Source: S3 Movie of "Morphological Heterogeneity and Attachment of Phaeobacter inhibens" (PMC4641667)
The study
The authors examine cell shapes, attachment to surfaces and the multicellular groups called rosettes (star-like groups of cells attached to each other by their poles) in the marine bacterium Phaeobacter inhibens, strain DSM17395.

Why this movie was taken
Rosettes could in principle arise because dividing cells stay attached, or because separate cells meet and stick. To look at the first possibility, single cells were followed by time-lapse; this is one of three such movies. Bacteria were spotted on a pad of agar with nutrient-rich 1/2YTSS medium, inverted onto a glass-bottom dish in a room heated to 30°C. No mutant, drug or fluorescent stain is described for these movies. Single panel, phase contrast, 100× objective: cells appear dark on a grey background. Images were taken every 10 min for 4 h; the file has 24 frames. No clock or scale bar is visible in the first and last frames, and the pixel size is not given.

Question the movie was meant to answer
When a single cell is followed over time on agar, does it divide, and how are the resulting cells arranged relative to one another?

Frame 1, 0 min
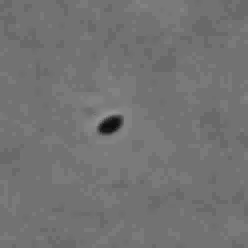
The system is a single Phaeobacter inhibens cell, a marine alphaproteobacterium of the roseobacter group, lying on nutrient agar at 30°C with no neighbour in contact. It takes up nutrients from the pad, builds biomass, copies and segregates its chromosome and then splits its envelope in two. In related bacteria the two poles of a cell often differ: one carries adhesive polysaccharide, and new wall may be added near one pole, so division can resemble budding. Rosettes of this species are held together at the poles. The experiment asks whether division alone could arrange sisters this way, because a cell followed from isolation cannot gain partners by collision unless another cell arrives. The agar also holds cells in place, so sisters lying together afterwards would not by themselves prove adhesion.

At present the cell is a short ovoid, somewhat less than twice as long as wide, and uniformly phase-dark, as expected for intact, dense cytoplasm. It shows no constriction, so it is probably a young cell early in its cycle, although one frame cannot show whether it is growing or still adapting to the pad. One end looks slightly narrower, but this is too subtle to assign old and new poles.

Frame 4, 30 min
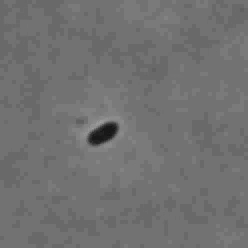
The cell is growing on the pad, which settles the earlier doubt about whether it was still adapting. It has lengthened by roughly a quarter in 30 min while its width has changed little, so new envelope is going mainly into elongation, presumably with chromosome replication under way inside. If that pace held, the cell would double in about an hour and a half.

At 20 min the cell was still a smooth ovoid, but by 30 min its flanks are flatter, with a faint dip on one side near the middle. This could be the first sign of constriction, where in most bacteria an FtsZ ring directs septal wall synthesis, but it is close to the resolution limit and needs later frames. The slightly narrower end noted at the start has not stayed distinct, so growth from one pole cannot be inferred. The cell shifts together with the faint speck beside it, which means the pad or stage drifted and the cell did not swim. No partner cell has arrived.

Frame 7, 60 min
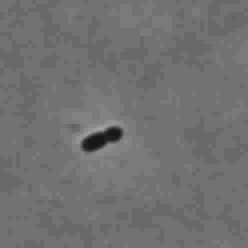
The cell is now dividing, and the division is unequal. It kept elongating, by roughly another 30% since 30 min, and an off-centre constriction appeared at 50 min and deepened into a clear waist by 60 min. The faint mid-cell dip at 30 min was probably not the start of this, because the flanks were nearly smooth again at 40 min. An FtsZ-guided division machinery is presumably drawing the envelope inward, but a dark bridge still joins the halves, so cytokinesis may be incomplete.

The waist leaves about three-fifths of the length in one compartment and two-fifths in the other. Related alphaproteobacteria often divide asymmetrically, giving sisters different sizes and cell-cycle timing. The smaller end was already nearly full width before the waist formed, so it did not emerge as a thin bud, though polar growth remains possible. The sisters lie end to end, joined at their future new poles, with a slight bend. Since no other cell arrived, this pair comes from division alone, but their connection is not yet evidence of adhesion.

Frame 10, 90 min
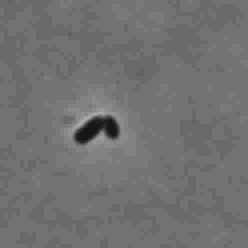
The two sisters have folded about their division site into a V while their new poles stay together. The pair was nearly straight at 60 min and bent by about 30° at 70 min. By 80 min it stood at roughly a right angle, and by 90 min the angle was narrower still. Most of the turning was done by the smaller sister, and fastest between 70 and 80 min.

Such folding suggests that the septum has closed or nearly so, perhaps leaving a link on one side that acts as a hinge. Both sisters have also lengthened by about a fifth since 60 min, so growth against the friction of the agar could buckle the pair at its weakest point. In *E. coli*, sisters slide side by side on agar but not in liquid, so contact with the gel can itself shape the pair (PMC2818839). Residual envelope or polar adhesive could also be the link, and phase contrast cannot tell them apart.

The sisters now radiate from a shared polar contact, a two-cell version of rosette geometry. In *Caulobacter*, however, rosettes join at holdfast-bearing stalk tips, which grow from old poles (PMC6372794), whereas this contact is between new ones.

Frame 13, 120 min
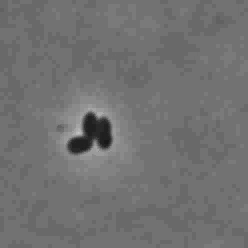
The larger sister has divided again and the smaller one is following, so the lineage is now three cells with a fourth probably forming. The larger sister developed a waist by 100 min, about 50 min after its mother did, and by 110 min had split into two roughly equal daughters that pivoted about the new septum, with little further turning afterwards. A second fold at a new septum suggests that bending at the division site is a recurring part of separation here. Its speed is less sure, because the families in both sibling movies also grow more than usual between these two frames, so the real interval may have exceeded 10 min. The smaller sister lengthened by about a third and shows only a shallow off-centre indentation, consistent with a smaller newborn needing longer to reach division size.

The rosette-like geometry noted at 90 min has weakened: the smaller sister now lies flank to flank with the nearer daughter, whose tip protrudes beyond its own. The family forms a zigzag, without a common polar centre. Growth and folding on agar could pack cells this way, with or without adhesive.

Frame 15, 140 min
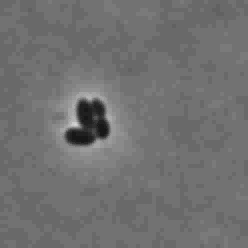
The smaller sister has now divided, so two generations of binary fission have turned the isolated founder into four cells. Its shallow indentation at 120 min became a clear waist at 130 min and a nearly complete split by 140 min. That is 20 to 30 min after the larger sister split, which supports the idea that its smaller birth size delayed its division.

The new pair stays end to end with only a modest bend, without the sharp fold of the first two separations. The neighbour along its flank may be blocking rotation, or the septum may not yet have released fully.

Meanwhile the larger sister's daughters each lengthened by roughly 15 to 20%. The outer one swivelled so that its inner end now lies under its sister's pole, making a contact closer to pole-to-flank. The four cells partly surround a small gap instead of radiating from shared poles. Growth, friction and crowding could produce this arrangement, though adhesive may still help hold it together.

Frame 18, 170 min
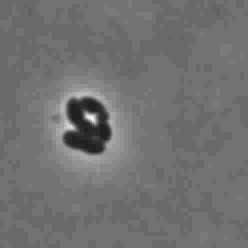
The four cells are still growing and have buckled into a small loop, with no further division clearly completed. The outer daughter of the larger sister has lengthened by roughly 40% since 140 min and shows a faint mid-cell dip by 170 min. About 60 min after its birth, this could be an early constriction, but it needs later frames.

The gap among the cells, just detectable at 140 min, roughly doubled in area with each frame from 150 to 170 min, so the loop opened progressively. The inner daughter tilted away and is now slightly bent, while the smaller sister's daughter beside it lengthened and arched, yet their neighbouring poles stayed together. If the earlier zigzag was read correctly, these are probably the poles made at the founder's division.

Cells that elongate while held at both ends should bow outward, so the loop fits contacts that resist separation. Polar adhesive or residual envelope could hold them, though agar friction could too. The smaller pair still lacks a sharp fold at its own division site, even with more space beside it, so crowding alone explains this less well. The result is a closed loop, without a rosette's common polar centre.

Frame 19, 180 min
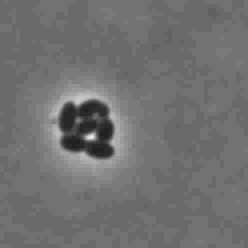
Both daughters of the larger sister have now divided, about 70 min after their birth, bringing the lineage from four cells to six. The faint dip in the outer daughter at 170 min was therefore an early constriction: a deep cleft now separates two cells that still lie end to end. The inner daughter, bent but without a clear waist at 170 min, now appears as two unequal cells folded into a sharp V. The longer, outer arm keeps its place beside the arched cell, with the pole probably made at the founder's division. The shorter, inner arm has turned about the new septum. Both sibling movies also change unusually much at this step, so more than 10 min may have passed and the fold need not have been abrupt. The straighter outer pair shows that septation does not always produce one, perhaps because its link has not yet released.

The inner arm swung into the former gap, nearly closing it, while a new gap opened beside the outer pair. The loop was therefore transient, and contacts are being rearranged as cells grow and divide. The smaller sister's daughters, born later, remain undivided; the pale notch inside the arched one is probably a remnant of the gap. All six cells stay clustered without a common polar centre.

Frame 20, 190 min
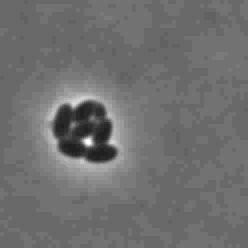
The smaller sister's arched daughter now appears to be dividing, about 50 min after its birth, while the other cells mainly grow. A paler band crosses the cell and was barely present at 180 min, leaving a longer part and a shorter one. The pale spot against its inner flank is probably the leftover loop gap between it and its neighbours, so only the band suggests a septum. The split looks unequal, like the founder's, but bending and overlap with neighbours make the proportions uncertain, and separation is not yet clear. The arched cell's sister is shorter, has lengthened little since 180 min and shows no distinct waist, so even cells born together are not strictly synchronous. The outer arm of the V has lengthened by roughly 15% and is still smooth-flanked.

The outer pair has begun to bend toward the neighbouring gap as the end cell swivels, with its division-site contact intact. This fits delayed release of the septal link suggested at 180 min, although pushing by growing neighbours could do the same. The gap persists, so packing remains incomplete. The cluster still lacks a common polar centre, and no outside cell has joined it.

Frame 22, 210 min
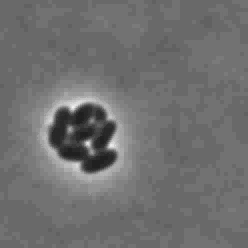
The outer arm of the V has now begun to divide, only about 20 to 30 min after it was first seen as a separate cell. Its outer flank was smooth at 190 min, showed a step near mid-length at 200 min, and by 210 min the two halves were visibly offset. This cell was born long, and by 210 min it had reached about the length at which the founder first showed a waist, so its early division fits a size threshold better than a fixed cycle time. It belongs to the larger sister's line and is starting a fourth round of division while the smaller sister's non-arched daughter, growing and tilting, still has no waist. The arched cell keeps its paler band and smooth outer curve, so its halves have not folded apart.

The outer pair has lost its end-to-end alignment. Mostly between 190 and 200 min, the end cell swivelled and its inner pole slid outward past its sister's pole, leaving a more pole-to-flank contact, much as their mother did by 140 min. The septal link has therefore probably loosened or broken, while adhesion or agar friction keeps the cells together. Growth and tilting of the neighbouring cell helped narrow the gap into a slit, so the family is becoming a packed microcolony instead of a rosette.

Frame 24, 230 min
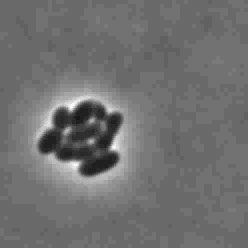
The long outer arm of the former V now forms two cells that kinked apart at their division site, mostly between 220 and 230 min, as one swung away from the cluster. It thus completed, or nearly completed, a fourth round of division before all cells had finished the third. The arched daughter of the smaller sister keeps its band but has not folded, so a count of eight cells assumes its septum has closed.

Two more cells are constricting. One of the outer pair was faintly indented at 220 min and is two-lobed by 230 min. The arched cell's sister has a shallow waist only now, about 90 min after its birth and some 40 min behind the arched cell. The two-lobed cell's own sister is the longest in the cluster yet shows no clear waist, so synchrony keeps eroding and length alone does not set the moment of division.

Most peripheral cells lie around a central relative, the V's inner arm, with their flanks facing it, instead of radiating from joined poles. Division without full dispersal has therefore built a compact clone here, but not a rosette. Because agar also restrains cells, the movie cannot show whether adhesive holds it together.

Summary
An isolated *Phaeobacter inhibens* cell grew on nutrient agar by elongating, constricting its envelope and dividing, and its descendants repeated this cycle without dispersing. Family area doubled roughly every 70 min. The founder lengthened from the start, formed an off-centre waist at 50 to 60 min and left unequal sisters, which folded into a V by 90 min. The larger sister split by 110 min and the smaller by about 140 min, giving four cells. These formed a transient loop that widened until 170 min. The larger sister's daughters then divided, giving six cells by 180 min. One of the new cells, born long, divided again between 200 and 230 min. The smaller sister's arched daughter formed a septum-like band from 190 min, giving eight cells if it closed, while its sister showed a waist only at 230 min.

Growth probably supplied the force that pushed relatives past one another. Links at division sites, probably with agar friction and perhaps adhesive, kept them together. Their early end-to-end and V-shaped arrangements therefore gave way to a compact, increasingly asynchronous clone.

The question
Yes, the cell divides, and so do its descendants. This is clear from 60 min (waist), 90 min (two sisters), 140 min (four cells) and 180 min (six). Sisters start end to end, then often fold into a V or slide until a pole meets a flank. By 230 min most outer cells lie around a central relative, without a common polar centre, so no rosette formed in this lineage.

The movie answers the question clearly for division and arrangement, although overlap makes the final count uncertain. It only partly addresses how rosettes arise: agar restrains cells, so staying together does not prove adhesion, and one lineage cannot exclude division-derived rosettes in liquid or test assembly by collision.

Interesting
1. Sisters often folded at the new septum. The first pair turned by about 50° between 70 and 80 min. The folds first seen at 110 and 180 min may be less abrupt, because all three films of this series jump at those steps and the real intervals may have been longer. The septal wall may split from one side, leaving a hinge, or growth may buckle a weak joint. Fast hinged snapping was not found among the Proteobacteria surveyed (PMC4999543), and *E. coli* sisters slide side by side on agar but not in liquid (PMC2818839), so contact with the agar may matter. The folding is clear, the mechanism uncertain. Second-scale imaging with membrane and wall dyes, on agar and in liquid, could test this.

2. The founder divided about 60:40, and the smaller sister divided 20 to 30 min later. Later, a cell born long began dividing within about 30 min, whereas the smaller sister's shorter daughter took about 90 min to form a waist. Division may depend on reaching a certain size, or cells may inherit different cell-cycle states; one long cell without a waist at 230 min shows that length is not the whole rule. I am confident of the delays, but not of their cause in one lineage. Many lineages with pole, FtsZ and replication markers could separate these.

3. Neighbouring poles, probably made at the founder's division, stayed together at 170 min while the cells beside them arched and opened a gap. Adhesive or residual envelope may resist separation there, though friction could suffice. My confidence is low. Polysaccharide-binding lectins, adhesion mutants and gentle flow could distinguish them.

